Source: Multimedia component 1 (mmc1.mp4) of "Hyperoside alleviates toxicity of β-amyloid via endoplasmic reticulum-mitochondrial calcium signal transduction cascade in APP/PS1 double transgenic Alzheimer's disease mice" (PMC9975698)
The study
The authors test hyperoside, a plant flavonol glycoside, in cell and mouse models of Alzheimer's disease. In culture they use HT22 cells, a mouse hippocampal neuronal line, exposed to aggregated amyloid-β (1–42) peptide, and they study calcium handling, mitochondria and cell survival.

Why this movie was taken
The file has no descriptive caption. It most likely belongs to the live calcium imaging in which HT22 cells were loaded with the dye Fluo-3 AM (5 µM, 30 min; green, brighter when intracellular calcium rises), washed, and filmed by epifluorescence on a DeltaVision microscope for 5 min after addition of 30 µM amyloid-β aggregates in HBSS buffer. Single panel, one green channel, scale bar 25 µm. No clock or treatment label is printed; the frame interval is not given. It is not certain whether the moment of addition is within the movie, or whether this is the amyloid-β condition rather than a control or a hyperoside condition.

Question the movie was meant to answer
Does the Fluo-3 signal in the cells change over the recording, and if so, in which cells, when and how?

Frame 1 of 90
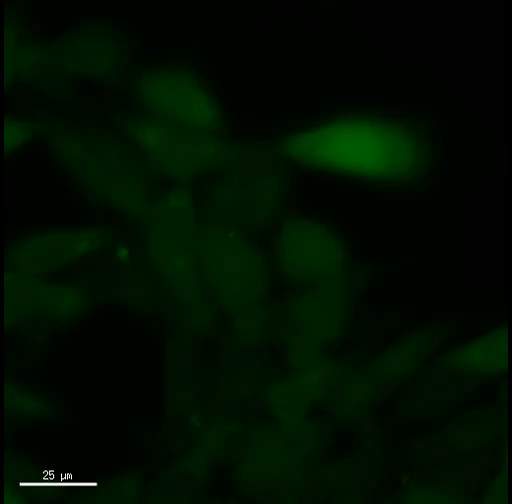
These HT22 cells, a mouse hippocampal neuronal line, hold free cytosolic calcium at roughly 100 nM against more than a millimolar outside, a gradient that plasma-membrane pumps, exchangers, SERCA on the endoplasmic reticulum and mitochondria work to maintain. Fluo-3 AM crosses the membrane, is trapped when esterases cleave it, and brightens when calcium binds. The experiment probably asks whether amyloid-β aggregates breach this control. In other work they have done so by forming membrane pores, opening calcium channels, or releasing ER stores through IP3 and ryanodine receptors.

At the start most cells look close to rest: the crowded spindle-shaped and polygonal cells in the cluster carry only a dim, even Fluo-3 signal. One tapered cell at the cluster's edge is several times brighter, and a few neighbours are modestly brighter. That cell may have raised calcium, but Fluo-3 is not ratiometric, so a thicker, rounder body or heavier dye loading would look the same; its blurred outline suggests it sits partly above the focal plane. Signal fills whole cell bodies, nuclei probably included, as expected for a freely diffusing dye. Only a change within each cell over time can separate these explanations, and whether amyloid-β is already present is unknown.

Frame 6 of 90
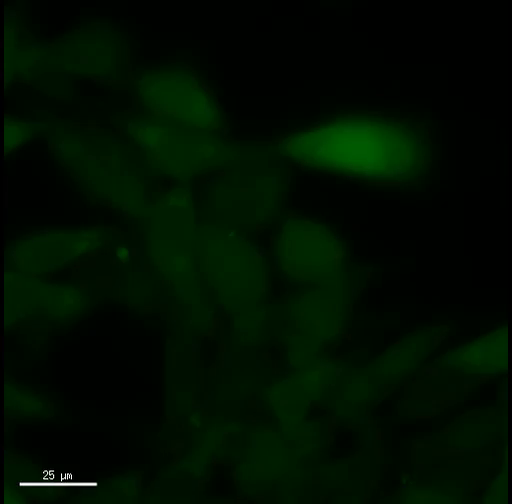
The cells hold their calcium steady over these six frames: no cell shows a Fluo-3 rise, oscillation or spreading wave, so influx and ER release seem balanced by pumping and uptake at whatever level each cell started. The bright tapered cell at the cluster's edge keeps both its signal and its shape, which would argue against a brief calcium spike; a sustained high level, heavier dye loading or a thicker body all still fit. The evidence is thinner than six frames suggests, because the images are so nearly identical that some may repeat one exposure, and the interval between them is unknown.

The dim neighbours also stay flat, which gives a baseline for each cell. Cell bodies do not shift at all. Either amyloid-β has not yet reached these cells, or it acts more slowly than this, or this is a condition without a response; the frames cannot say which.

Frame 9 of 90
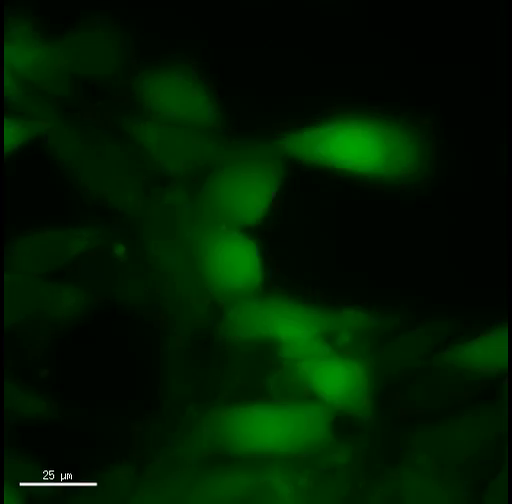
A subset of HT22 cells now raises its calcium, ending the steady baseline, while the cluster's edge pulls back or is pushed. The tapered cell is the cleanest evidence: its Fluo-3 signal climbs by about three quarters with almost no change in outline, so its dye was not saturated earlier. The left-border cell roughly doubles, the far-upper cell begins to rise, and a dim upper cell brightens by about half. Cells along the cluster's inner edge and below it brighten most, several-fold. The dim left-hand cells stay flat, which argues against a simple lamp or exposure change.

The two cells bordering the gap are no longer where they were, leaving bare space, and those beside it look rounder or bunched. All this falls between one frame and the next, too fast for crawling unless filming paused there. Fluid addition may have dislodged or pushed them, or calcium-driven actomyosin contraction may have retracted them. A weak, even glow also begins to appear in the cell-free bath, which would fit added solution or dye from damaged cells. Bunching thickens cells, so some of their brightening may not be calcium. Amyloid-β entry or ER release could drive the rise, but so could stretch-activated channels, which raise calcium under fluid shear in other cells [PMC7948745]; the frames cannot separate these.

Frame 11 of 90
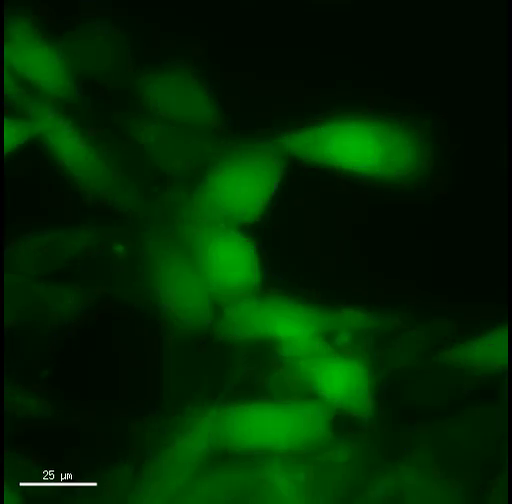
More HT22 cells now join the calcium rise, each with its own onset. A cell tucked behind the rounded inner-edge pair and an elongated cell at the lower end were near baseline two frames ago and now show clear Fluo-3 signal; the far-upper spindle, which had begun to rise, more than doubles. The earlier responders, including the left-border cell, keep climbing. Outlines shift by only about a micrometre, so this brightening is better explained by calcium than by bunching.

The slanted spindle below the far-upper cell shows how a rise begins: its upper end, beside the responding far-upper and left-border cells, is already strongly bright while its lower end remains near baseline some 50 µm away. Calcium is therefore probably sweeping through this cell from one end, as entry or release there spreads by calcium-induced release. Its place next to earlier responders makes local spread by released ATP or gap junctions possible.

Other cells stay flat, including the dim left-hand cells, so no wave passes to every neighbour. That patchiness also fits a shared stimulus meeting different thresholds, through amyloid-β pores, channels or ER release. The glow of the bath rises further. No strong responder has clearly begun to recover, so calcium entry or release probably still outpaces clearance.

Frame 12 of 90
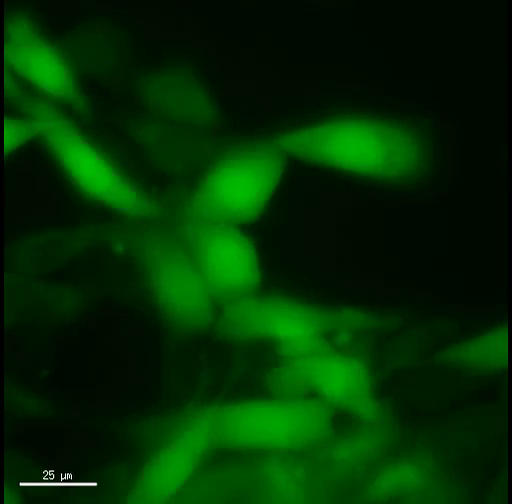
The later-responding HT22 cells are now in the steep part of their calcium rise, while some first responders are levelling off. The slanted spindle, lit only at its upper end a frame ago, now carries strong Fluo-3 signal along its whole length, so the front crossed the rest of the cell, some 25 µm or more, within one frame. Its far-upper neighbour climbs too. The slanting cell at the lower end also jumps, and the cell near the lower right rises steeply. A front that stays strong as it advances suggests regenerative release, with calcium promoting more release through IP3 or ryanodine receptors, more than a slow leak through a few pores.

The tapered cell and the lower rounded inner-edge cell climb only slightly, and one early lower-group cell has begun to dim, so clearance may be catching up with entry. The upper inner-edge cell and the left-border cell still rise, so the first responders do not act together. The dim upper and left-hand cells stay nearly flat, which again argues against a wave passing through every neighbour.

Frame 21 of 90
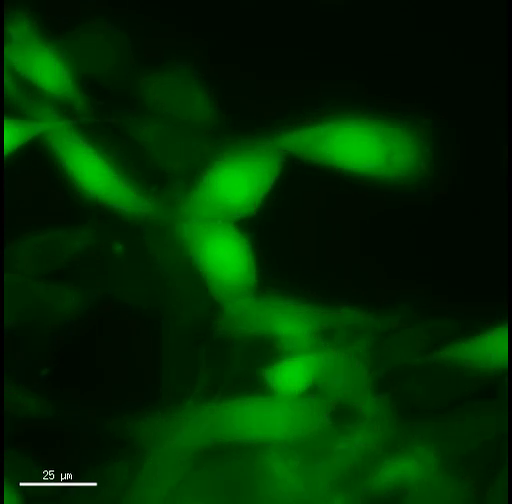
The HT22 cells now diverge: some clear their calcium while others hold it high or start late. The cell tucked behind the rounded inner-edge pair loses most of its Fluo-3 signal within about five frames and stays low. The slanting cell at the lower end declines more slowly, still falling at the end. The left-border and right-border cells do the opposite and keep rising slowly, so bleaching or a lamp change does not explain the losses. Pumping by PMCA and SERCA, with mitochondrial uptake, probably outpaces a closing calcium source in the cells that fade. Because the first cell fades almost into the background, dye loss through a leaky membrane remains possible.

A small, previously dim cell beside the lower group jumps to among the brightest within two frames, as its right-hand neighbour fades, so calcium is not simply spreading between them. The inner-edge pair climbs further, so the earlier levelling-off of its lower cell was not saturation; the lower cell is still at its highest here, while the upper has just begun to slip. Sustained entry or weak clearance could maintain these plateaus and the slow climbs.

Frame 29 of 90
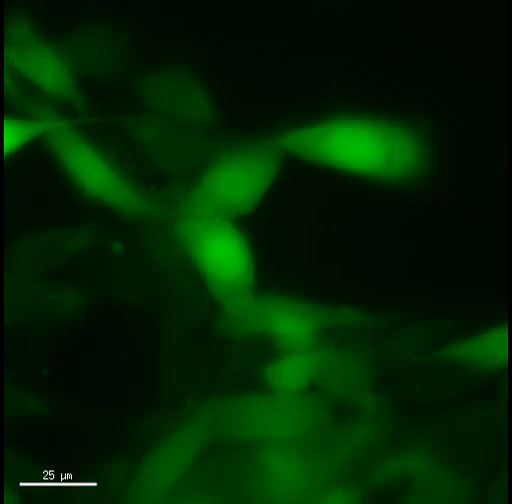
Recovery is now the dominant response: most HT22 cells that raised their calcium are bringing it down, each at its own pace. The upper cell of the inner-edge pair loses much of its Fluo-3 signal steadily over these eight frames. Its lower partner holds high for longer and only begins to dim near the end. The small late responder falls throughout, and the far-upper spindle cells and the right-border cell also decline.

The slanting cell at the lower end breaks the pattern: after falling by more than half, it brightens again slightly along its length around frames 24–27 while its neighbours keep dimming. This is a small second calcium rise, about a tenth of the first, probably a further release from a partly refilled ER store or renewed entry.

The tapered cell and the left-border cell stay bright, which argues against uniform bleaching or lamp drift. Outlines hardly change, so thinning does not explain the fall. The gradual decay fits clearance by PMCA, SERCA and mitochondria as entry or release wanes, though some dye leak remains possible. Because touching partners diverge, any gap-junction coupling is too weak to equalise their calcium. If amyloid-β pores are present, these recovering cells can still compensate for them.

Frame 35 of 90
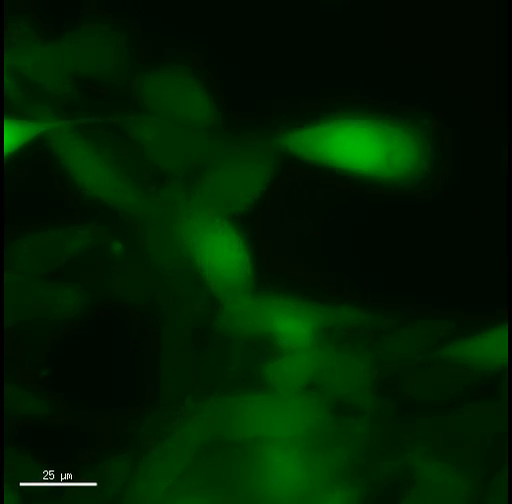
The HT22 cells that responded are now well into their calcium recovery. The upper cell of the inner-edge pair falls until its Fluo-3 signal nearly matches its dim upper neighbours. The far-upper spindle cell and the slanted spindle below it fall over the same frames. The lower partner, which held its plateau longest, now declines steadily too, still well above its dim neighbours. The slanting cell at the lower end also loses its small second rise.

These cells keep their outlines and a faint even signal, and nearby dim cells stay flat. That favours PMCA, SERCA and mitochondria restoring a low calcium level over membrane rupture with wholesale dye loss, though slow leak cannot be excluded. The pair seems to differ more in how long calcium entry or release lasted than in whether clearance works.

The tapered cell and the left-border cell remain bright. Neither has returned to its level before the rise, so both probably still have sustained entry or weak extrusion. In the tapered cell this adds to a high starting signal, but the left-border cell began much dimmer and remains several times its starting level. No other recovered cell shows a clear second rise.

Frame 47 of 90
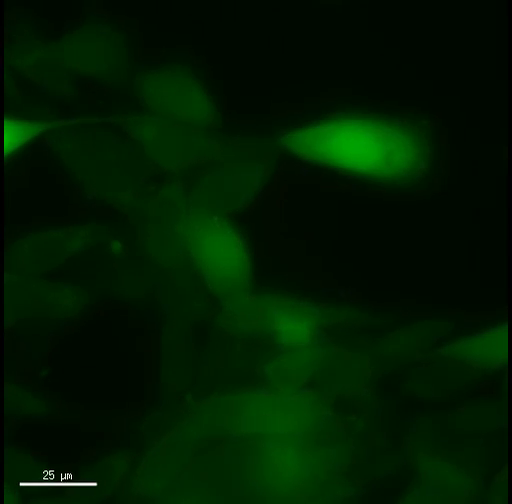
The HT22 cells are finishing their calcium recovery and settling toward new steady levels. The slanted spindle near the left-border cell loses its remaining excess Fluo-3 signal by about frame 41, leaving a faint, even body like its neighbours. The lower partner of the inner-edge pair falls mostly over the first six frames, then flattens at a level still above the cells around it. The lower group also dims, more gradually.

This slowing decay is what pumps and exchangers would produce once the calcium source has largely closed, because extrusion falls as calcium nears rest. The lower partner's residual signal could mean a small continuing leak, or simply a thicker, bunched body at resting calcium.

The tapered and left-border cells stay bright and dim by only about a tenth, so bleaching alone cannot explain the larger decline elsewhere. No new cell responds and none fires again over these frames. Apart from the lower slanting cell's small second rise, that suggests one transient episode so far rather than repeated oscillation or a progressive calcium overload.

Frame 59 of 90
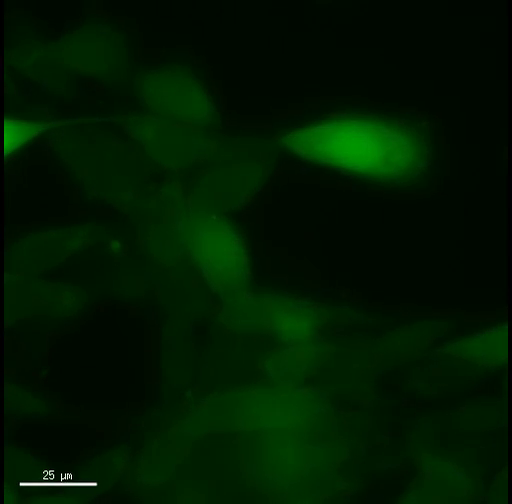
The HT22 cells have almost settled: over these twelve frames no cell starts a new calcium rise and none fires again, so what remains is a slow tail of recovery. The small late responder and the broad, blurred cells below it lose more Fluo-3 signal, gradually and without a step. The lower partner of the inner-edge pair also drifts down again after its brief flat stretch. The tapered and left-border cells lose about a tenth each yet stay far brighter than their neighbours, consistent with a calcium load that is only slowly being cleared.

A tail like this fits PMCA and SERCA working slowly as calcium nears rest, perhaps while mitochondria hand back calcium they took up earlier. The dim upper cell and the recovered slanted spindle do not fade at all over the same frames, so general bleaching or dye leak contributes little. The broad cells of the lower group also creep slowly toward the inner-edge pair, so some of their dimming could come from changing thickness or focus. If amyloid-β is present, it is not driving a progressive, population-wide overload over this period.

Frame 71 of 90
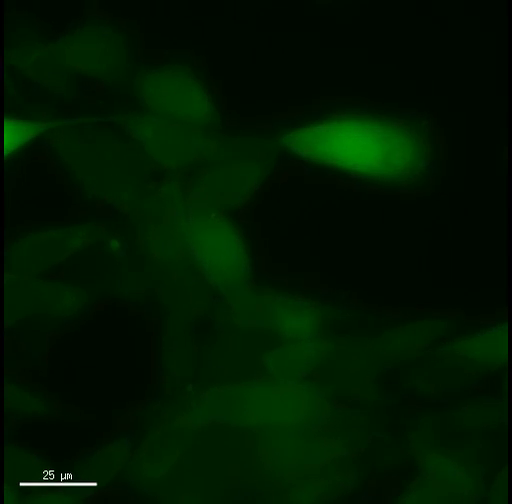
The HT22 cells stay close to their settled state: none starts a new calcium rise, oscillates or fires again. What remains is a gradual loss of Fluo-3 signal, clearest in the broad, blurred cells of the lower group, and slighter in the lower inner-edge partner, the right-border cell, and the tapered and left-border cells. No step marks this loss, so nothing suggests sudden membrane rupture.

The loss is confined to cells still above their starting level. The dim upper cell and the recovered slanted spindle hold constant, so a fade shared by all cells through bleaching or dye leak is not the main cause; PMCA and SERCA removing the last excess calcium fits better. The broad cell of the lower group also slides about 2 µm toward the inner-edge pair while the tapered cell stays put, so stage drift is unlikely and slow cell contraction or tension release is possible. Its movement may account for part of the group's dimming.

The tapered and left-border cells remain far brighter than their neighbours, probably through continuing entry or weak extrusion, with loading and thickness adding to the tapered cell's signal. The absence of a second general episode fits a stimulus that has ended or receptors and channels that have desensitised.

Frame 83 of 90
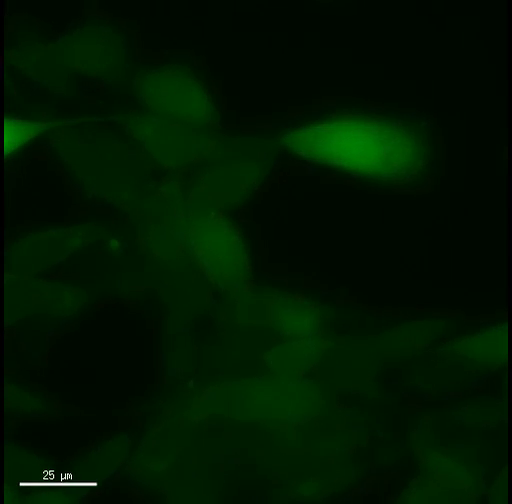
The HT22 cells hold their settled state: over these twelve frames none starts a calcium rise or fires again. A slow loss of Fluo-3 signal continues in the broad blurred cells of the lower group, the lower inner-edge partner and, by about a tenth, the tapered cell. The dim upper cell and the recovered slanted spindle still do not fade. Because the loss spares them, bleaching or general dye leak explains it less well than continuing PMCA and SERCA extrusion in cells with calcium left to clear.

The lower group's broad cell creeps another 2 µm or so toward the inner-edge pair, so its tension or attachment is still changing after most of its calcium signal has gone. The movement is too slow for the sudden shift that opened the episode and could reflect relaxation, or actomyosin remodelling.

The tapered and left-border cells still far outshine their neighbours. The tapered cell is now nearer its starting level, so loading and thickness probably explain most of its brightness, whereas the left-border cell remains well above where it began and probably keeps raised calcium. With no late response, this remains essentially one transient episode in a subset of cells, and if amyloid-β is present, it has not overwhelmed their calcium clearance so far.

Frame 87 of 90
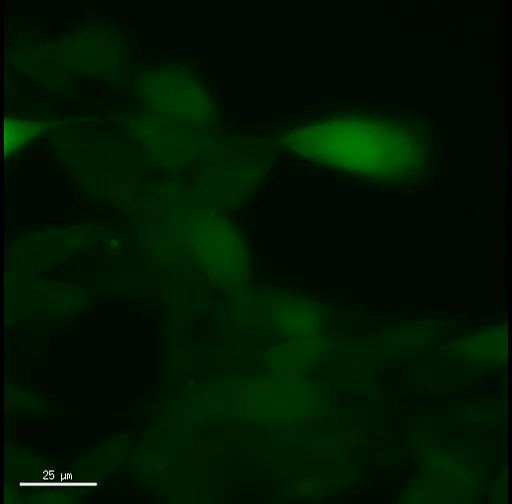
The HT22 cells barely change over these four frames: none starts a calcium rise or visibly shifts its outline, and the tapered cell dims only by the small amount expected from its slow recovery. Calcium entry and clearance are therefore close to matched in each cell.

With the recording nearly over, the recovered cells still hold a faint, even Fluo-3 signal, so their membranes probably remain tight enough to retain dye. The tapered and left-border cells remain the brightest. The tapered cell has come most of the way back to its already high starting signal, which points to loading or thickness, while the left-border cell still shines well over twice as brightly as at the start, which points to lasting calcium. The early episode, which began as the cluster's edge moved, has not recurred across the cluster. A brief trigger such as fluid addition, or an amyloid-β response that the cells then compensated for, would both fit. Without a matched control, this movie cannot tell them apart, and it says nothing about slower damage after filming ends.

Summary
HT22 cells keep cytosolic calcium low by balancing entry and ER release against PMCA, exchangers, SERCA and mitochondrial uptake; Fluo-3 reports shifts in that balance. Times assume 90 frames span 5 min evenly, about 3.3 s each; every third frame repeats the one before, so there are about 60 separate images, and filming may have paused before frame 9. Calcium looked steady through frame 8. At frame 9 (about 30 s), a subset had raised calcium, and two cells bordering the gap had gone from their places. Others joined at frames 11–12, with a front crossing the slanted spindle from its upper end, and one small cell surged by frame 14 (about 45 s). Some cells were recovering by frames 17–21; most were by frames 29–35 (about 95–115 s) and close to baseline by frame 59 (about 195 s), with the lower group last. One lower cell made a small second rise around frames 24–27. No progressive overload followed.

The left-border cell began modest, rose slowly to about four times its starting signal by frames 21–29, and ended with about half of that rise, so loading alone cannot explain it. The tapered cell doubled but ended with only about a fifth of its rise. Dim cells did not fade over the same late period, so bleaching is not the main cause of the slow tail. Amyloid-β pores, channel opening, ER release or mechanical stimulation could each have triggered the episode. In other neurons and astrocytes, amyloid-β oligomers caused a calcium influx that reversed when delivery stopped [PMC4995397].

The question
Yes, Fluo-3 signal changes, strongly in a subset of cells. It starts between frames 8 and 9, spreads to more cells by frames 11–14, and mostly declines by frames 29–59, with a slow tail afterwards. Inner-edge, lower-group, right-border and spindle cells give clear transients; the left-border cell stays high, a dim upper cell gives only a small brief rise, and the left-hand cells remain flat. The movie answers which cells change, and when in frames, clearly. It answers how only partly: cell movement and thickening confound the first rise, and single-wavelength dye gives no absolute calcium. It cannot attribute the response to amyloid-β, because treatment, addition time and a matched control are missing.

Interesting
1. Gap-edge cells are displaced just as calcium rises, and a weak glow appears in the cell-free bath over frames 9–11 and persists after the cells dim. Added fluid would fit all three, but so would contraction or damage that releases dye. The coincidence is clear, its cause uncertain. Vehicle addition at the same flow, blebbistatin, BAPTA-AM and Piezo1 block would separate these.

2. The lower group keeps creeping toward the inner-edge pair: its broad horizontal cell moves about 10 µm between frames 11 and 87, some 7 µm of it after frame 29, while the tapered cell stays fixed. Stage drift is therefore unlikely, and slow tension release or actomyosin remodelling is possible. I am fairly sure of the movement, not its mechanism. Actin imaging with ROCK inhibition would test it.

3. Touching cells differ in onset and duration, yet the slanted spindle lights first at the end nearest earlier responders, and one lower cell rises twice. This may reflect local ATP or gap-junction signalling on top of different receptors, ER stores or clearance capacity. The diversity is clear, its source a guess. Faster imaging, ratiometric Fura-2, calcium-free buffer, thapsigargin and apyrase, with labelled amyloid-β, would distinguish entry, store release, ATP signalling and uneven peptide binding.

